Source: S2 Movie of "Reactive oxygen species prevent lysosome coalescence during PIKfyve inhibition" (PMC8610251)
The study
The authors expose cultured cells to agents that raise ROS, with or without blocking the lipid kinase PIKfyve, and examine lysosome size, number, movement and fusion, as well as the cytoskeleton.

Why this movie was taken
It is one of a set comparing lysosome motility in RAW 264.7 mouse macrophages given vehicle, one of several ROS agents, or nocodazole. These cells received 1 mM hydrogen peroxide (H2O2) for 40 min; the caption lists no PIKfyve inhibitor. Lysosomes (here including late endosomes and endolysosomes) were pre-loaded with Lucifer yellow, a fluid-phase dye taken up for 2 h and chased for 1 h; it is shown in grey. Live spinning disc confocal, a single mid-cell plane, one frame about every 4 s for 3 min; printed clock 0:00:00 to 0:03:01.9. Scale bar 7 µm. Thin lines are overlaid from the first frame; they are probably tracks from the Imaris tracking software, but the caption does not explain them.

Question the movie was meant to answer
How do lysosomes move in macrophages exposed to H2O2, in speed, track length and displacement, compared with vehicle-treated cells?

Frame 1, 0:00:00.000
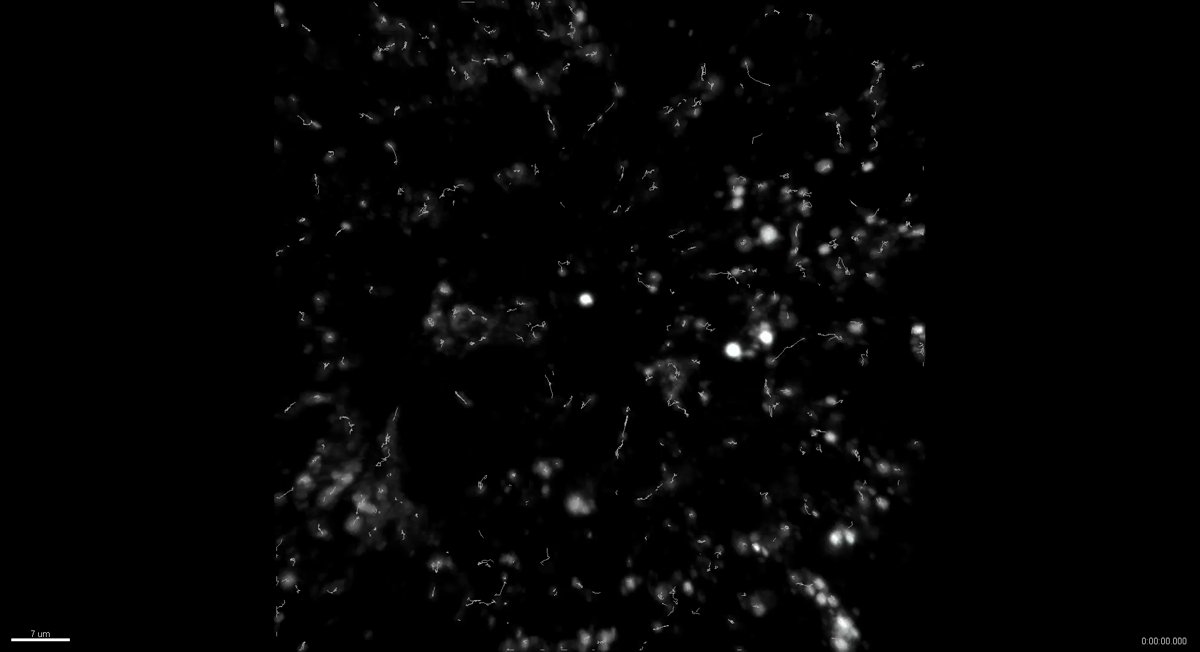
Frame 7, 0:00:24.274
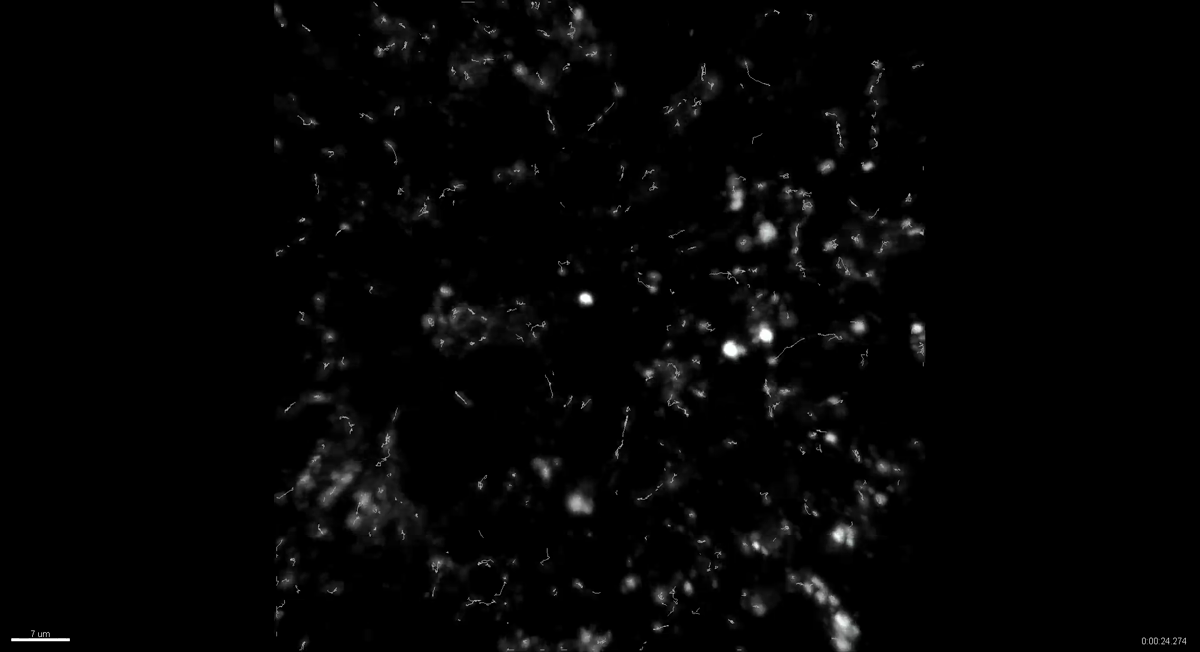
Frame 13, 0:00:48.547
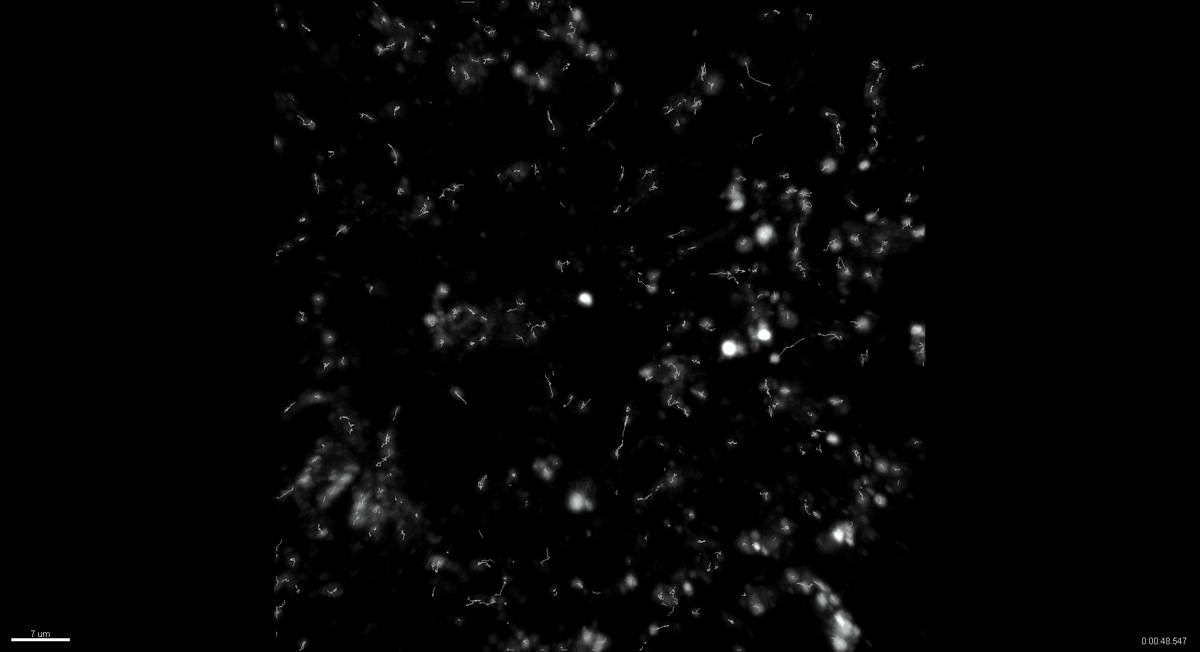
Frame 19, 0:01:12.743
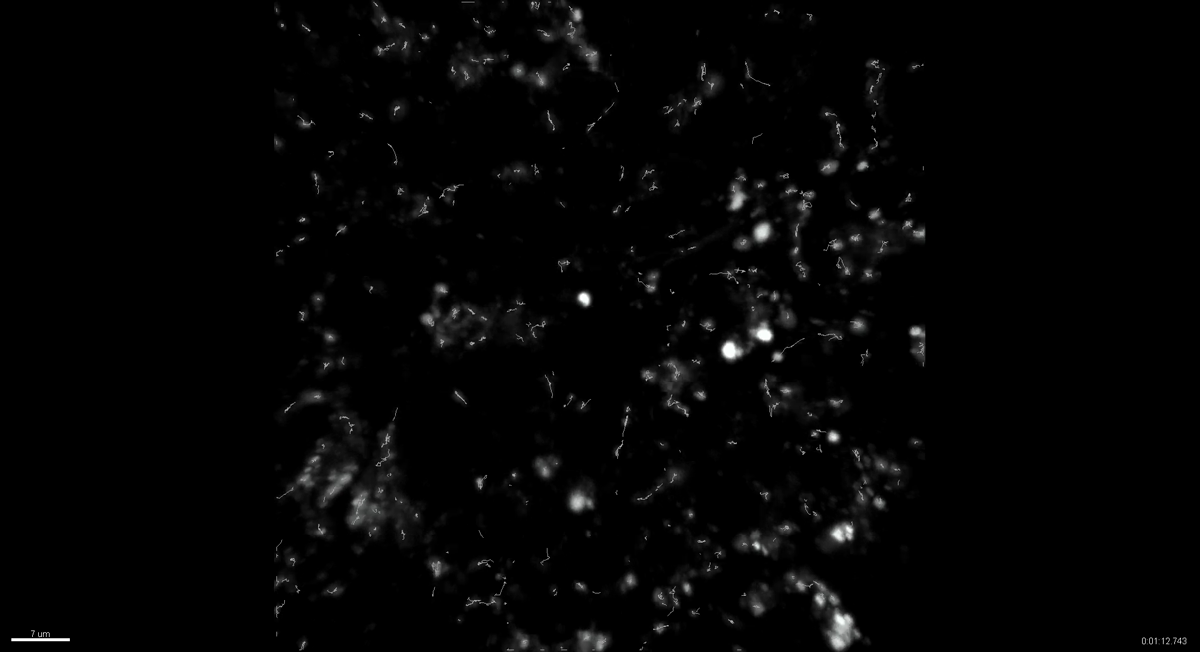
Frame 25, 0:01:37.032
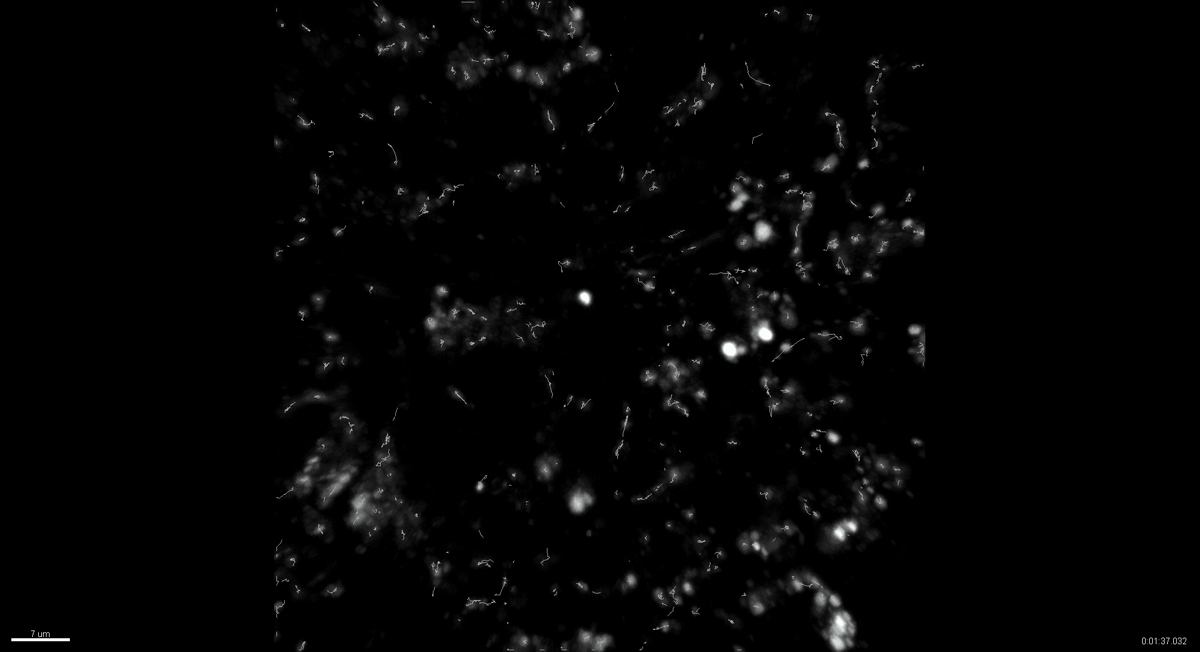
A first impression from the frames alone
Peroxide may restrain lysosomes more than loss of microtubules does. By the summary's measure, typical net displacement in 24 s is about 0.3 µm here, about 0.45 µm with vehicle and about 0.4 µm with nocodazole. Yet directed runs of up to about 7 µm persist here. If real, peroxide would reduce local jiggling more than it abolishes runs, pointing to a stiffer or more crowded cytoplasm, reduced actomyosin agitation or low ATP, rather than to microtubule loss alone. There is one movie per condition, and compression freezes dim lysosomes, so this is only a lead.

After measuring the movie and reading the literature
Peroxide slows lysosomes; paper already plots it
In the one peroxide macrophage movie lysosomes move less than in two untreated movies and one nocodazole movie, an order the paper already plots, while part of the gap to nocodazole is whole-cell wobble and the cause cannot be told from these movies.

Tests that would decide the cause, tracer particles, an ATP sensor and run segmentation in raw data, cannot be run on these movies. What follows concerns one RAW peroxide movie, two vehicle movies and one nocodazole movie.

In that peroxide movie lysosomes are less mobile. With the drawn tracks removed, typical 24 s displacement is 0.20 µm, against 0.32 and 0.30 µm with vehicle and 0.29 µm with nocodazole. The order against vehicle held in four of four brightness classes, and against nocodazole in three of four. The codec freezes about a third of peroxide spots late in each 12-frame cycle, more than elsewhere, but keyframes alone give the same lab-frame order, and that matcher recovered imposed shifts. One measure disagrees: the authors' drawn lines are no shorter than in vehicle, although my segmentation breaks them.

The nocodazole comparison is weaker. The paper says macrophages without microtubules round up and wobble, moving lysosomes in bulk. Subtracting neighbours' motion removes 26-56% of the 24 s gap, depending on the detection threshold. A gap remains, with separate intervals at 48 s in tracking but overlapping ones between keyframes. RPE movies, tracked the same way, changed order with the time interval. Wobble is therefore part of the answer, not all.

Does peroxide quiet jiggling more than runs? The evidence is mixed. At 24 s, moves above 1 µm fell about 59% against vehicle, more than the 29-39% fall of the median, and directed stretches were rarer. But at 96 s between keyframes large moves were not reduced, and against nocodazole large relative moves were as common with a smaller median. A uniform slowing would also thin the tail. One lysosome does travel about 4.7 µm along its drawn track; no continuous 7 µm run was found.

The source paper already plots the result. Fig 7 puts peroxide lowest and nocodazole between it and vehicle, for speed, track length and displacement in both cell types. Fig 6 shows microtubules remaining in peroxide, so surviving runs are expected. The authors propose impaired motors or adaptors. Related work fits either view: peroxide slows axonal transport, perhaps partly through ATP loss, oxidation damages KIF1A in vitro, and vesicle jiggling in fibroblasts depends on myosin-II.

Seen: lower motility in one peroxide movie, and a shared-motion component in one nocodazole movie. Inferred: motor or adaptor failure as main cause. Untested: stiffness, crowding, actomyosin and ATP.

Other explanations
1. Stiffer or crowded cytoplasm, less actomyosin agitation or low ATP (first reader): about 20% as main cause. The deciding tests (tracer particles, ATP sensor, raw-data segmentation of runs) cannot be run here. My partial test, jiggling against large moves, is mixed. Against it: versus vehicle at 24 s, relative median falls 29-39% and moves over 1 µm about 59% (0.012 vs 0.029, 0.029); runs per 1000 spot-frames 0.87 vs 1.97, 2.81, not corrected for bulk motion. For it: at 96 s between keyframes, moves over 1 µm are not reduced (0.371 vs 0.397, 0.358) while the median is lower (0.563 vs 0.823, 0.664), with wide intervals; versus nocodazole, large relative moves are as common or commoner (0.012 vs 0.011; strong spots 0.014 vs 0.007) with a smaller median. A uniform slowing also thins the tail, so this cannot separate the two.
2. Codec freezing: inflates the 24 s effect; keyframes keep the lab-frame order. About 10% that it creates the vehicle gap.
3. Field variation: not excluded, 1 RAW H2O2 movie; the paper's three experiments agree for H2O2 against vehicle.
4. Display brightness: S6 is brighter; the nocodazole gap vanishes in the dimmest class.

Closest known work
Nearest: PMC8610251 (source, opened), same order plotted for the same conditions. Left as new: only a neighbour-relative gap to nocodazole in one movie each, unexplained.
PMC3407799 (opened): H2O2 inhibits axonal transport of mitochondria and Golgi-derived vesicles; azide acts similarly, so ATP loss may contribute. Neurons, not lysosomes; no nocodazole comparison seen in passages read.
PMC13196361 (opened): H2O2 at 1 mM or more lowers gliding speed and the processive fraction of purified KIF1A; oxidised microtubules do not slow it. In vitro.
PMC6125338 (opened): fibroblast vesicle diffusion falls 10-40 fold with blebbistatin, little with colchicine. No peroxide.
PMC7514293, PMC8508806 (search summaries only): ATP depletion or myosin inhibition in T cells.

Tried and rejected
A check returned nothing; redone in checks. Single-step (4 s) displacements rejected as codec-frozen. Overlay extents not used for inference: lines fragment or merge, and 21 S6 components exceed 3 µm against 0 in H2O2. S6 run counts (4.17 per 1000) rejected as bulk-contaminated. RPE: H2O2 vs nocodazole 0.054 vs 0.041 at 24 s, 0.112 vs 0.121 at 48 s, 0.190 vs 0.262 at 96 s, and image correlation slightly higher in nocodazole (0.811 vs 0.800), so inconclusive. A search for peroxide and cytoplasmic stiffening found nothing direct.

